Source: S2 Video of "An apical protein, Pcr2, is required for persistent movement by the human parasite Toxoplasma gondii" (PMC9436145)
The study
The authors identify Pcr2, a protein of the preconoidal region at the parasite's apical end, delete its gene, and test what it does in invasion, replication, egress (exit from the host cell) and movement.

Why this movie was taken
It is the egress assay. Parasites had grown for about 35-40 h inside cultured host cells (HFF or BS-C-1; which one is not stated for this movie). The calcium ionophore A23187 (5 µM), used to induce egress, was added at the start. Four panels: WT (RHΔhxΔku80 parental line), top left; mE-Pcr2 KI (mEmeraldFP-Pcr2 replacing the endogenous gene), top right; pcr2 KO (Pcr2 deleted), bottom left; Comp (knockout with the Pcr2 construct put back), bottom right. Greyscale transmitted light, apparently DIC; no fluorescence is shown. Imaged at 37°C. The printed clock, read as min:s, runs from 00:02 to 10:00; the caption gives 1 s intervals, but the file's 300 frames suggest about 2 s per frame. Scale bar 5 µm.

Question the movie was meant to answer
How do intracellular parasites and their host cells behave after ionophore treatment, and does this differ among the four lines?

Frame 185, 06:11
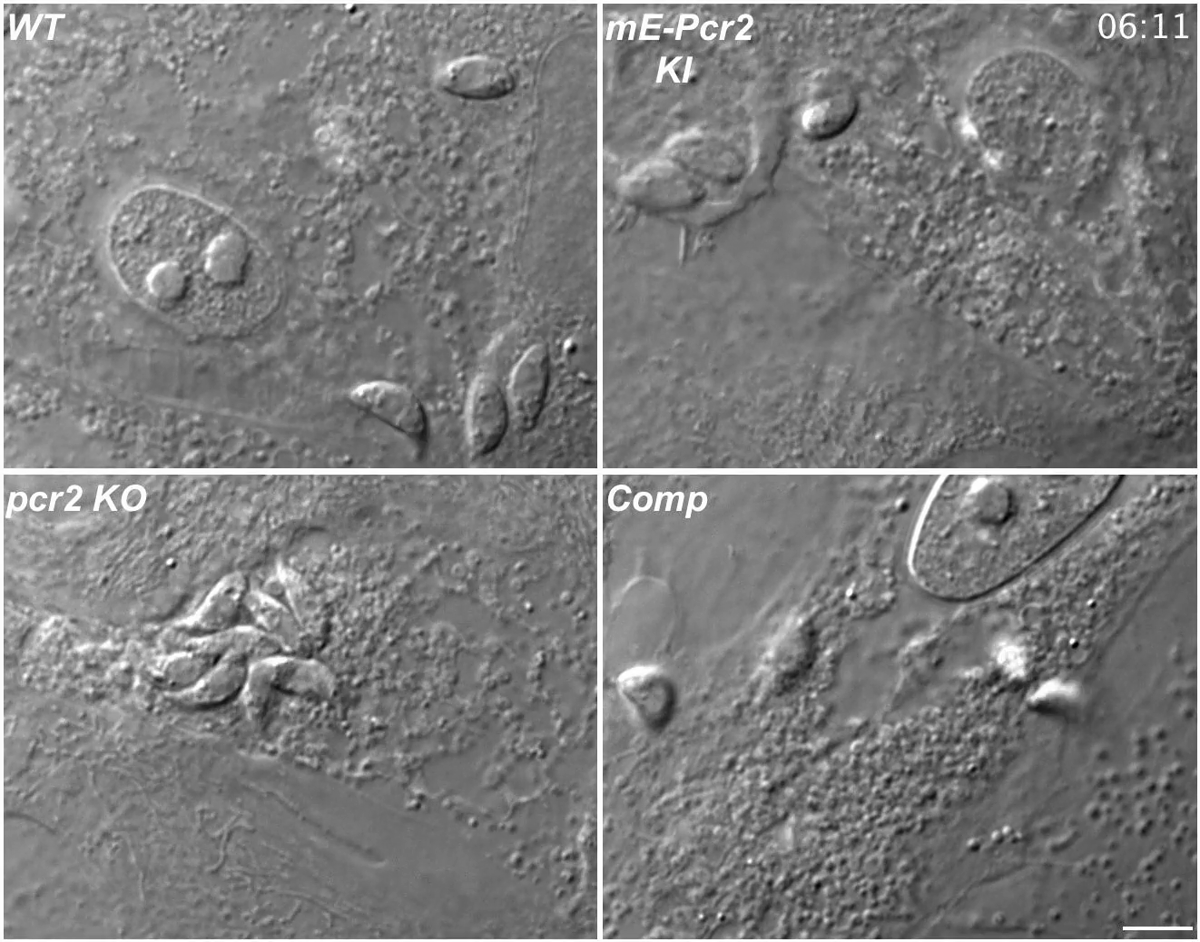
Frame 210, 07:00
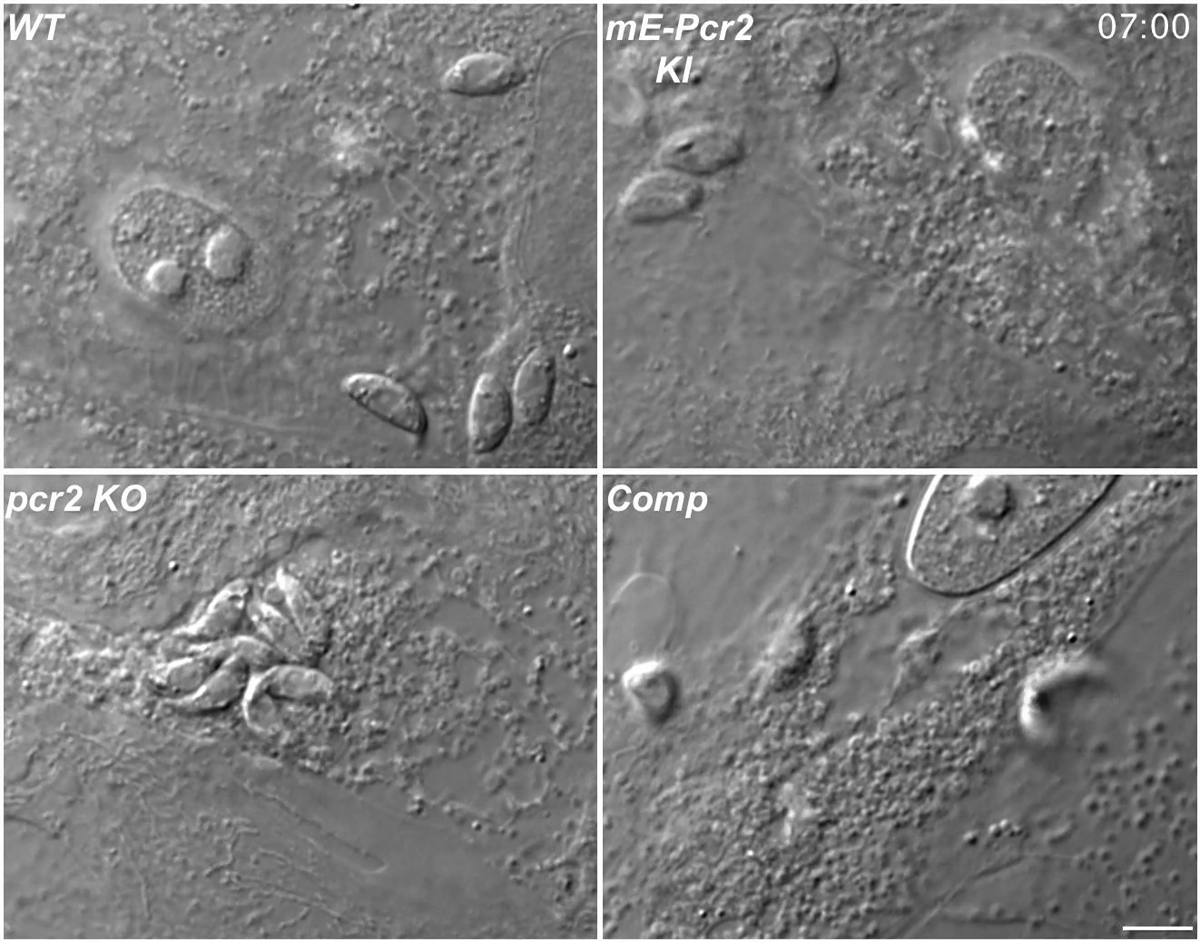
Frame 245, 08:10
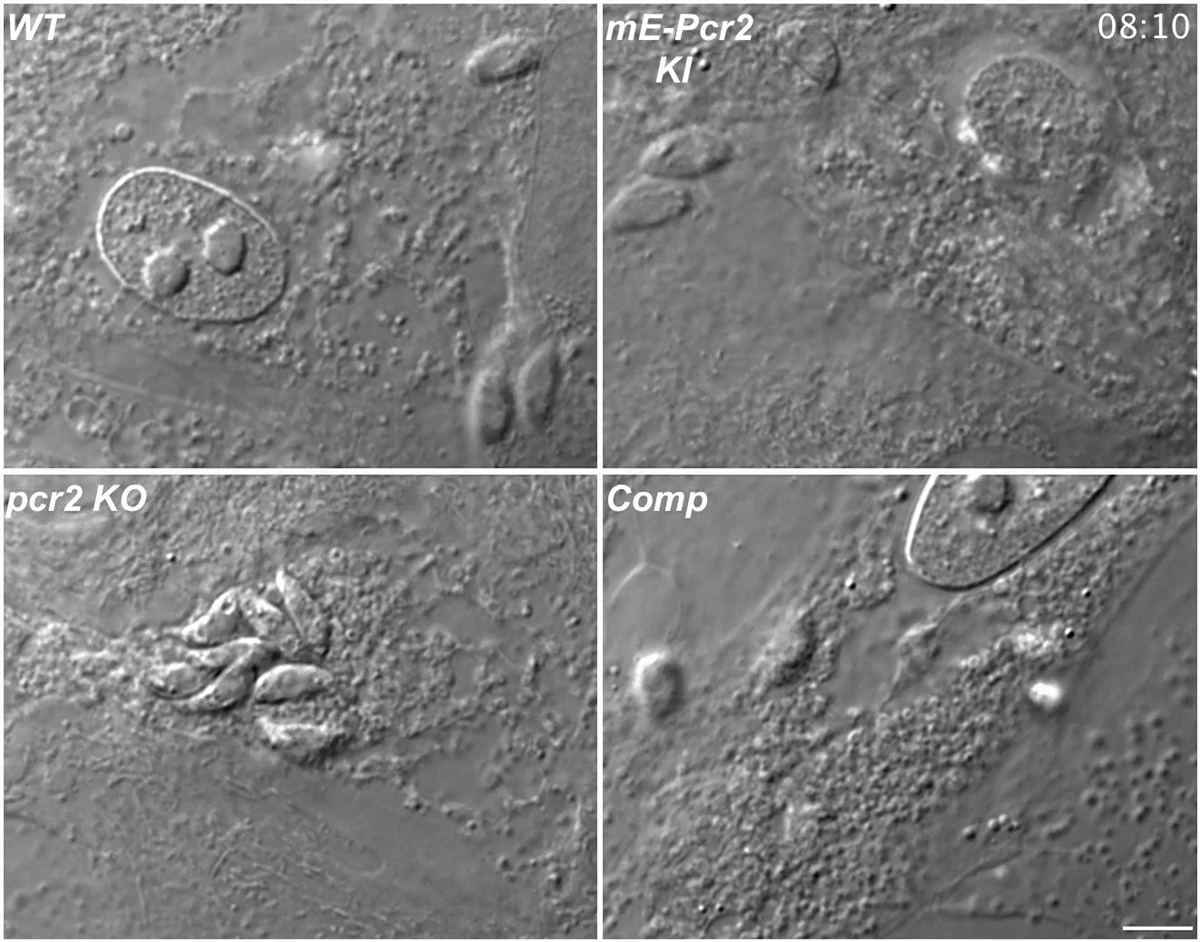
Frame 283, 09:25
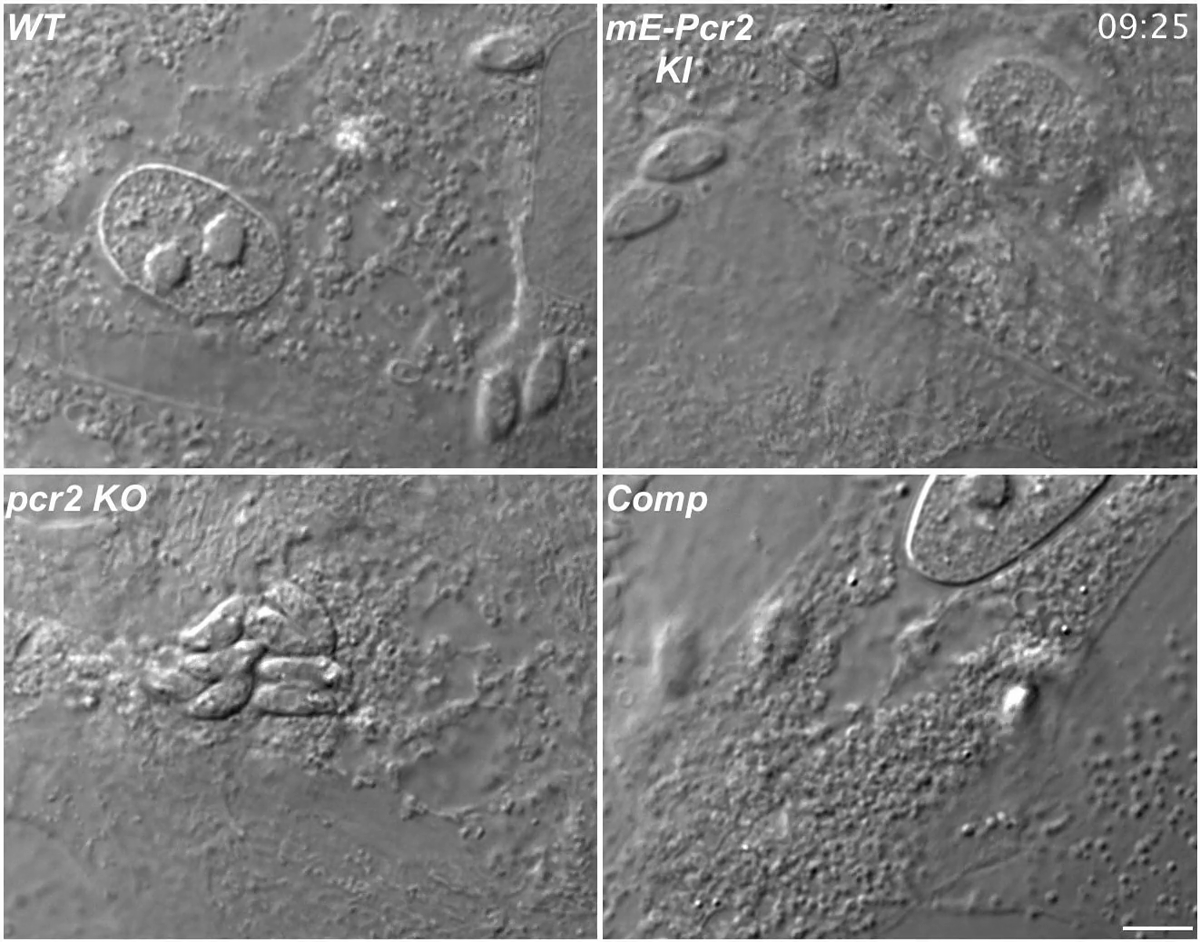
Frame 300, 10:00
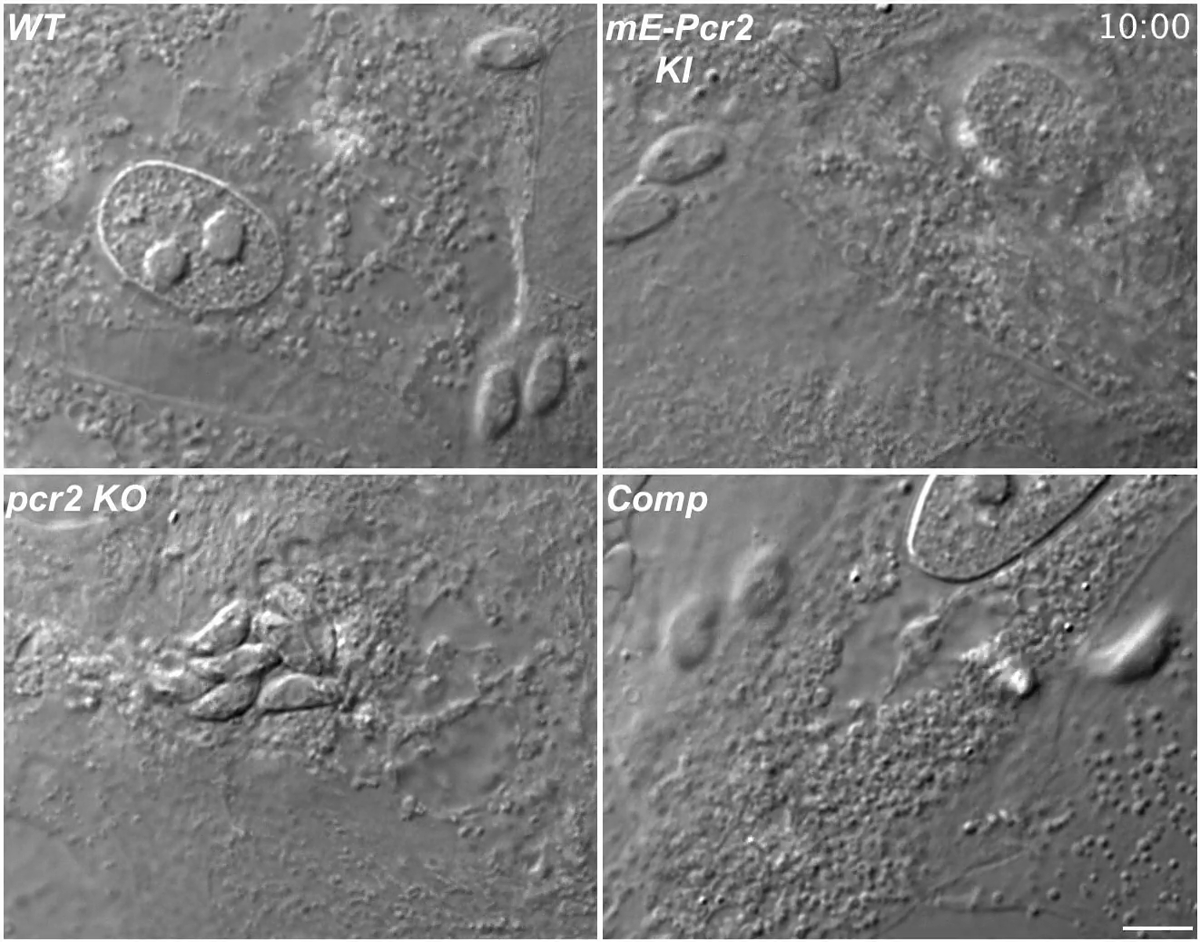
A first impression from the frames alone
A knockout parasite runs through host cytoplasm near gliding speed, loops round and docks beside its neighbour again. Seen: from about 07:35 the cell leaves the cluster, ploughs through granules at 07:51-07:59, turns, lies beside its neighbour by 08:10 and is tucked under it by about 08:34. Inference: without Pcr2 the motor can still push a body through cytoplasm, but the run is short and curved and ends at its origin. Either persistence is lost, as when apical F-actin flux starts and stops, or the rear is held by an elastic tether such as the residual body or vacuole membrane. The two make different predictions: a tether gives a fixed radius and recoil, while lost persistence gives random endpoints.

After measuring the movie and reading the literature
One mutant parasite jerks around its neighbour
In one of four filmed vacuoles, one Toxoplasma parasite lacking Pcr2 did not simply dash out and dock again: it appears to have gone round its neighbour about one and three-quarter times inside the dying host cell, in sudden advances with long stops and several backward slips.

One parasite, in one of four knockout vacuoles looked at, is the whole basis of this report, and its identity cannot be proved during frames 229-236, when it is partly hidden.

A parasite told to leave its host normally moves away from its siblings. The first reader saw one pcr2 knockout parasite run out through host granules at about 07:52 and come back to lie beside its neighbour, and asked whether a tether or a lost heading brought it back.

The run is real. In frames 236-249 the leading end covers about 20 um for a net 4 um, with fast steps of 1.0-1.9 um/s and near stops between (hand-read). The background moves at most about 2 px and no frame is repeated.

But it is part of a longer journey. The parasite leaves the neighbour's upper right near frame 74, lies below by 96, bends round the left end at 111, slips back at 123, tries again at 161, 179 and 219, crosses above at 227-236, makes the fast outer loop, bends round again at 249, lies above at 276-283 and shoots off at 284. That is about 1.75 turns, net clockwise. About 13 moves are forward and 4 are backward; all four slips occur while the body is bent round the neighbour's left end. These counts are by eye.

A statistic on moving pixels supports directed movement but not circling as such. At the neighbour it is positive (+0.20), yet a scan of centres gave its largest value, negative, outside the loop, and a best clockwise value only a little above chance.

Recoil along the outward path does not fit, because the parasite returns by another way and goes on. The slips could be elastic. Purely random restarts fit less well, and knockout tracks in Matrigel extend normally with shorter runs (Fig 7). I favour fitful, mostly forward gliding steered by the neighbour and the edge of the lysed cell (about 55%). Steering is inferred, and the mechanism, including apical F-actin, is untested.

No circuit was found in three further knockout vacuoles (S3, S4), though sudden moves and stops were. Lingering is not special to the knockout: some complemented parasites also stay and reach out from one place.

The paper already reports sudden advance, long pauses, backward sliding and vacillation before escape. Fig 5C samples this recording only to 05:00. What is left as new is one example in which these movements add up to a circuit round a sibling.

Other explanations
1. Elastic element (bent body, residual body or vacuole membrane): 15% for the whole path, more for the slips, which all occur in the bent pose. Against for the loop: it does not come back the way it went and continues past its origin. PMC5375643 reports that the inter-parasite F-actin network collapses after ionophore and the residual body is left behind.
2. Lost heading, random restarts: 15%. For: 4 of about 17 moves are backward. Against: 13 of about 17 are in one sense; Matrigel tracks extend. Moves were scored by eye.
3. Intrinsic circular gliding independent of the neighbour: 10%. Circular gliding is a normal mode. Against: radius varies from about 2.4 to 6.5 um and the body bends tightly round the neighbour.
4. Two parasites taken for one, or passive host pushing: 5%. Against: near-continuous frames and still background. The gap at f229-236 keeps this open for the linking of laps; the excursion f237-249 itself is one continuous body.

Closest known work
Nearest: PMC9436145 (source, opened). Same: bursts, pauses, backward slides, vacillation before leaving. Left as new: only that one parasite's movements add up to a circuit round its sibling.
PMC5375643 (opened, passages): F-actin network collapse and residual body left behind; no circling seen.
PMC11631758 (opened, passages): circular, helical, twirling and back-and-forth gliding of extracellular parasites from actin flow; not egress.
PMC9839348 (opened, passages): wild-type 3D motility in bursts through an attachment ring, with stalls; without the ring, directionality falls; not egress.
PMC5242020 (opened, passages): circular gliding and egress block in actomyosin mutants.
PMC4711953 (opened, passages): MyoH needed for motility and egress.
PMC5262382 (opened, passages): Plasmodium sporozoites move inside oocysts before egress.
PMC6372287 (not opened, abstract only): apical F-actin flux from FRM1.

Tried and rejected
Drift and repeated frames: rejected. Docking as an end point: rejected (f249-285). Return along the outward path: rejected. Direction kept after every stop: rejected by 4 backward slips. Movement asymmetry as proof of circling: rejected, because the scan's strongest value is at a centre outside the loop and negative. Burst counts: not used, the control disc gave 14 frames with z > 6 against 11, because the same parasite crosses it. A repeat in S3 or S4: not found. Ten literature searches on titles and abstracts gave no match for circling a sibling during egress. S6 and S7 movies not opened; Fig 7 used.

